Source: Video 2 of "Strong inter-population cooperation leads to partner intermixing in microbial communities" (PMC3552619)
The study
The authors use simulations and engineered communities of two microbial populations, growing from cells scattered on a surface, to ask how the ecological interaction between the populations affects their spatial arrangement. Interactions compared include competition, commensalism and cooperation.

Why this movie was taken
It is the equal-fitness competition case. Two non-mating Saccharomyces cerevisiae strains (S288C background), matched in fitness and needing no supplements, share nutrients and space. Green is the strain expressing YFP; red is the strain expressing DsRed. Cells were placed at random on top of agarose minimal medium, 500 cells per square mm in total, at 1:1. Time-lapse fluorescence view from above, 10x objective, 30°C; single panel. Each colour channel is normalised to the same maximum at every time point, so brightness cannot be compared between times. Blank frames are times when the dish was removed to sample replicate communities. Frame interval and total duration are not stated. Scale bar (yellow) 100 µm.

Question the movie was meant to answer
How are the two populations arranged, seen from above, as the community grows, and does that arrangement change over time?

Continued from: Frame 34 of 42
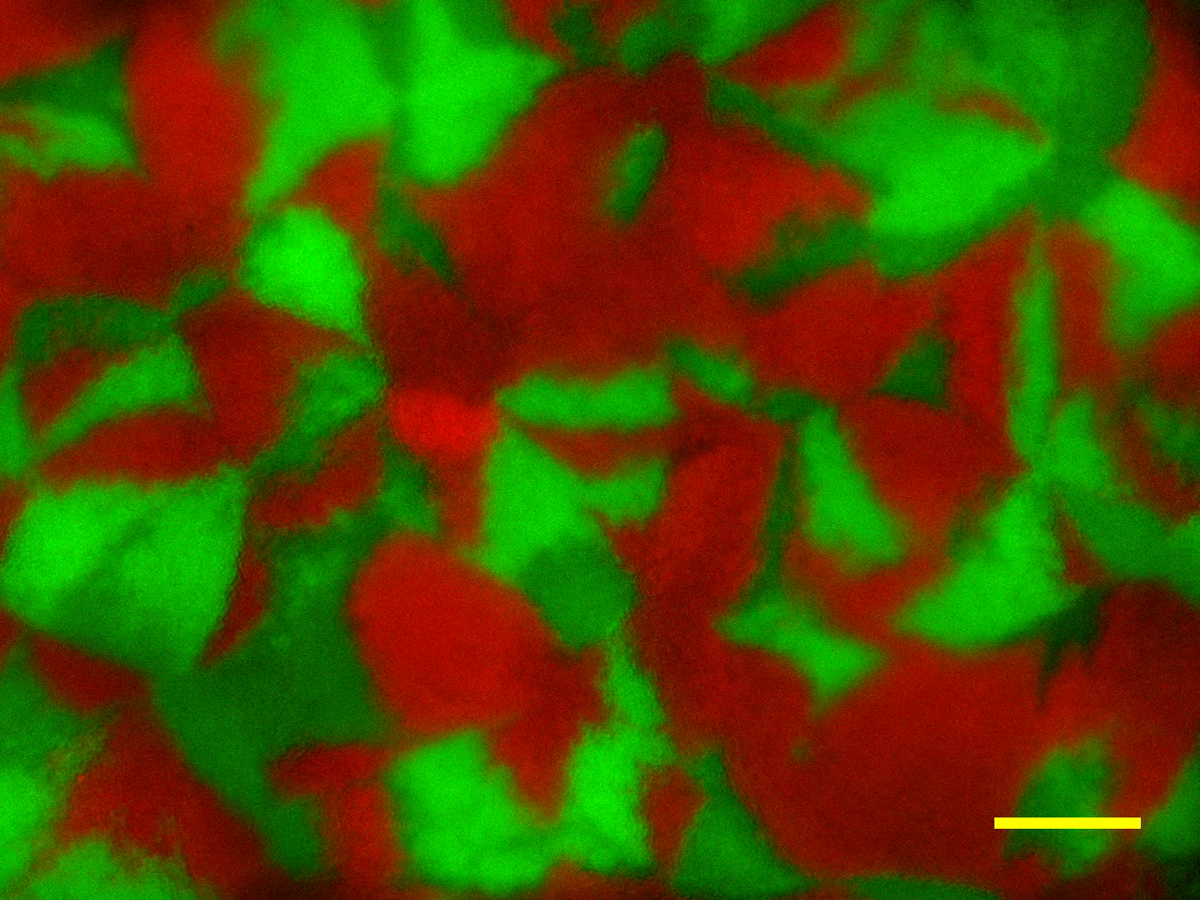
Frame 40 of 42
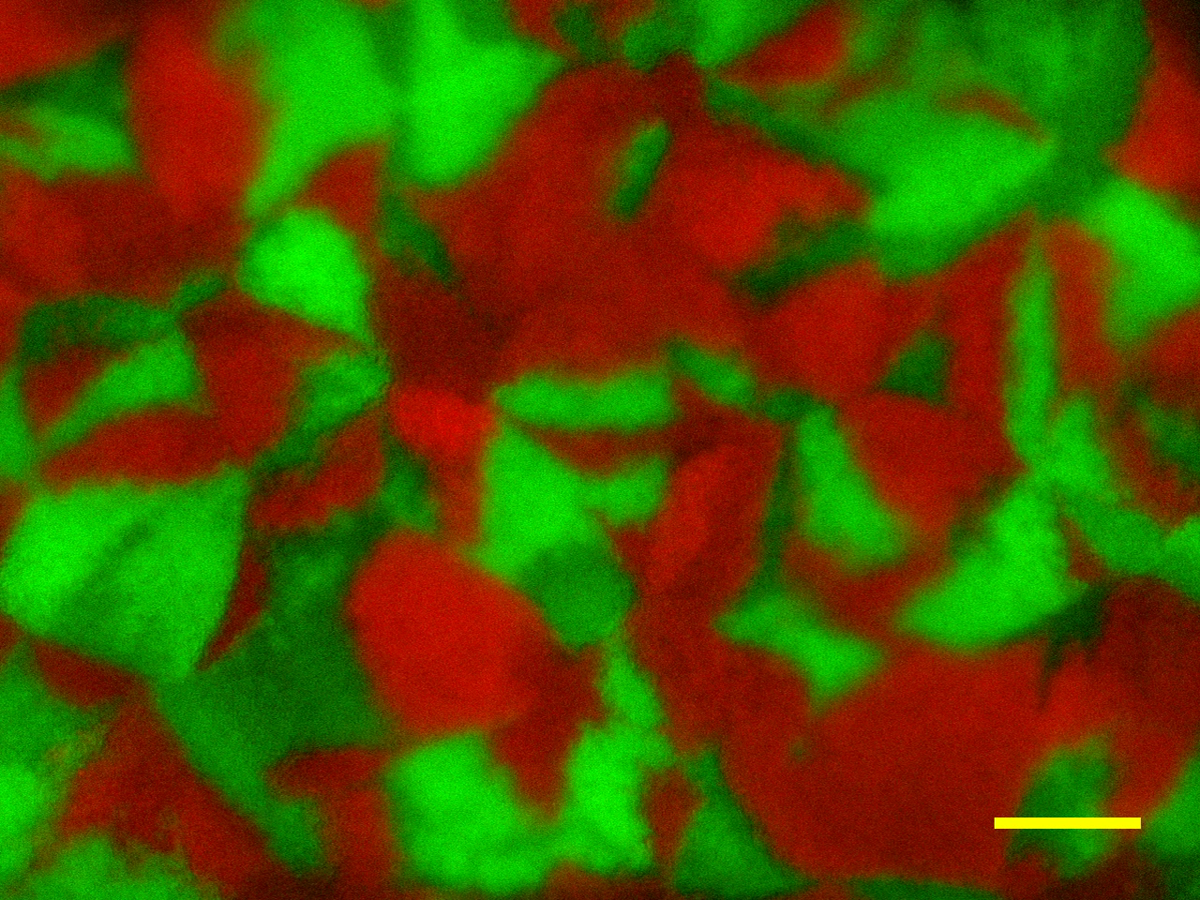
The two strains hold essentially the same territories throughout this interval: YFP-DsRed borders stay put, and even thin YFP wedges and the narrowed island within DsRed persist. Neither strain is overgrowing the other, as expected when matched neighbours share nutrients and block each other sideways. Any remaining growth is probably upward, each family building on its own ground, but a view from above cannot separate slow thickening from a halt as nutrients run low.

What changes, gradually, is the contrast within each strain. The DsRed tract across the middle now shows a brighter rounded lobe, and an elongated DsRed patch beside it has brightened against a darker edge, so the unevenness I described for YFP is not unique to that strain. The diagonal seam in the large YFP patch has also become clearer. These domains probably reflect clonal mounds differing in thickness or reporter content, though slight refocusing could contribute. The once-outstanding bright DsRed family now stands out less from its kin, perhaps because their fluorescence is catching up.

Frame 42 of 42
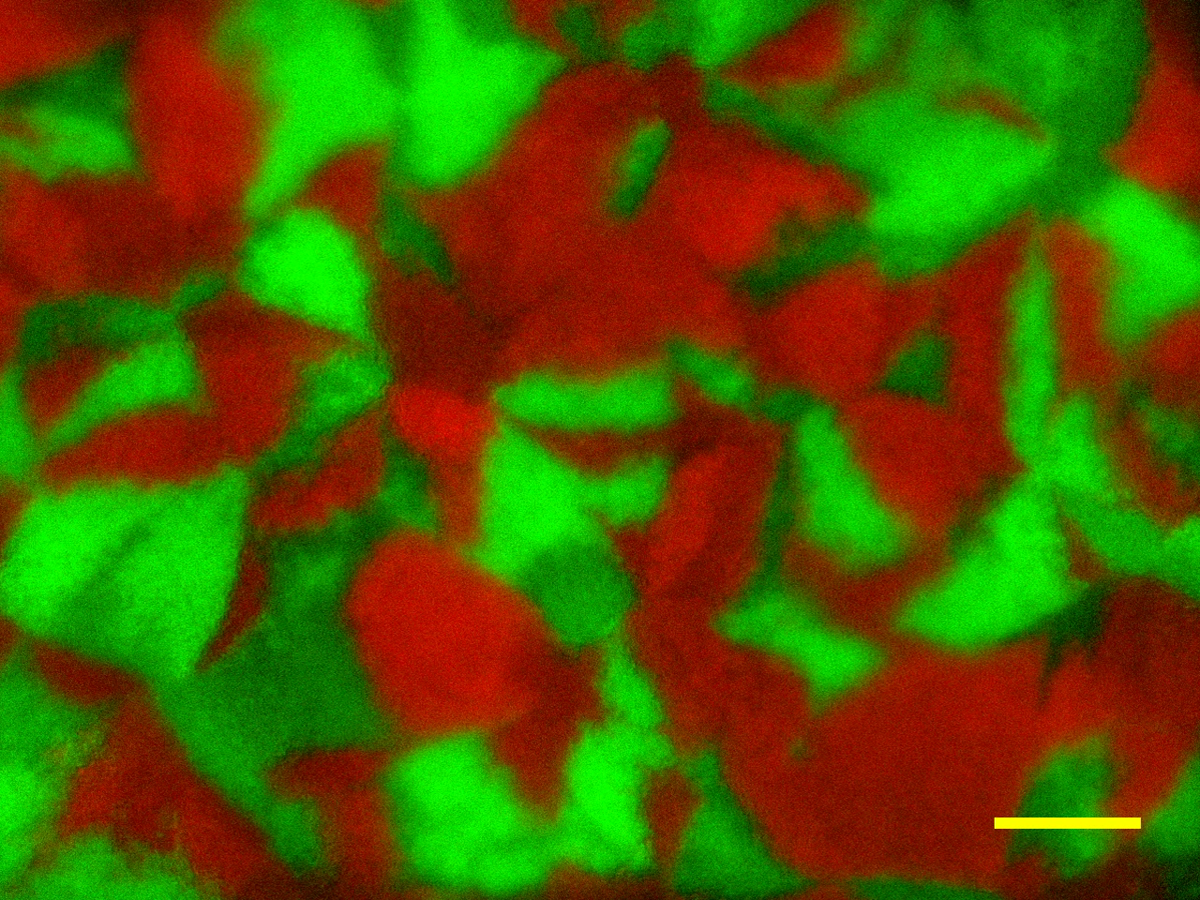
The two strains did not visibly rearrange, so the community ends as a stable mosaic. Even the most vulnerable pieces hold: the thin DsRed sliver beside the large YFP patch, the YFP island within the DsRed tract and the diagonal seam between YFP domains all keep their place and shape. YFP patches brighten together, which fits the per-frame scaling rather than a physiological change.

Seen from above, then, matched competitors form side-by-side single-strain patches, from slivers about 20 µm wide to masses about 145 µm wide that join into branching tracts several hundred micrometres long. Each strain shows on about half the surface. The layout changed while families spread and fused, then largely froze once the surface filled. Founder position, early starts and local pushing probably set each patch's size, since neither strain shows a consistent advantage. The cells may still be stacking upward or may have stopped as nutrients ran low. In a related competing yeast community, top-view patterns also stayed static while growth turned vertical, and sections showed segregated columns [PMC3823188], but this view cannot test that here.

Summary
Two fitness-matched yeast strains compete for nutrients and space. Yeast cannot crawl, so daughters stay beside their mothers and each marker traces ancestry. The frame interval is not stated, so times are frame numbers. At frame 1, founders of both strains lay scattered as single cells, pairs and small clusters. By frame 5 many were compact families of up to about eleven cells, and some YFP and DsRed families touched. By frame 11 many held roughly 30 cells; same-strain neighbours fused, while different strains met along ragged borders. By frame 22 the families had formed a near-continuous mosaic with about an eighth of the surface bare. Families facing those gaps spread until the surface closed, to under 1% bare by frame 28 and fully soon after. From frame 34 to 42 borders held and mainly brightness within patches changed. Local birth, pushing and founder position probably explain the pattern. Whether cells kept stacking upward or stopped as nutrients ran low cannot be seen from above; in a related competing yeast community, growth turned vertical and formed segregated columns under a static top view [PMC3823188].

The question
Seen from above, the populations lie side by side as irregular single-strain patches, from slivers about 20 µm wide to masses about 145 µm wide that join into branching tracts several hundred micrometres long, with some ragged mixing where families met early. The arrangement does change: scattered founders (frame 1) become separate families (frame 5), then a fused mosaic with gaps (frame 22), then a closed one (frame 34) that is essentially the same at frame 42. Each strain holds about half of the occupied area throughout (DsRed 48-53%), with no evident winner; in the paper's unequal-fitness movie, by contrast, the fitter strain comes to cover most of the field. Visible area is not cell number. The movie answers the top-view question clearly for this one field. It does not show the vertical arrangement or clock times.

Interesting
1. Two YFP families that are dim at frame 5 stay dim as they grow to ordinary size by frame 11, which suggests inherited weak expression without an obvious early growth penalty. The broad dim patch seen by frame 34 is not simply one of them spreading: it also includes a lone YFP family and part of another that were once bright and later faded. So lineage and late fading both contribute. I am fairly confident of the mixed origin, less so of the causes. Test: isolate cells from each part, then measure YFP per cell, reporter copy number and growth rate.

2. A DsRed founder still only two cells at frame 5 is isolated and about 47 µm wide at frame 22. By frame 25 it and the advancing DsRed tract have met and closed the gap between them, enclosing a YFP island. Open space may offset a late start. Confidence is moderate, from one example. Test: relate final area to founding time and Voronoi area across many families.

3. Some YFP wedges and parts of once-bright patches dim between frames 22 and 34 while their positions hold, and the YFP island narrows from about 51 µm at frame 25 to 29 µm at frame 34. DsRed cells may overlie the wedges, or thickness, expression or focus may differ. Confidence in any cause is low. Test: vertical sections, with a constitutive volume marker.

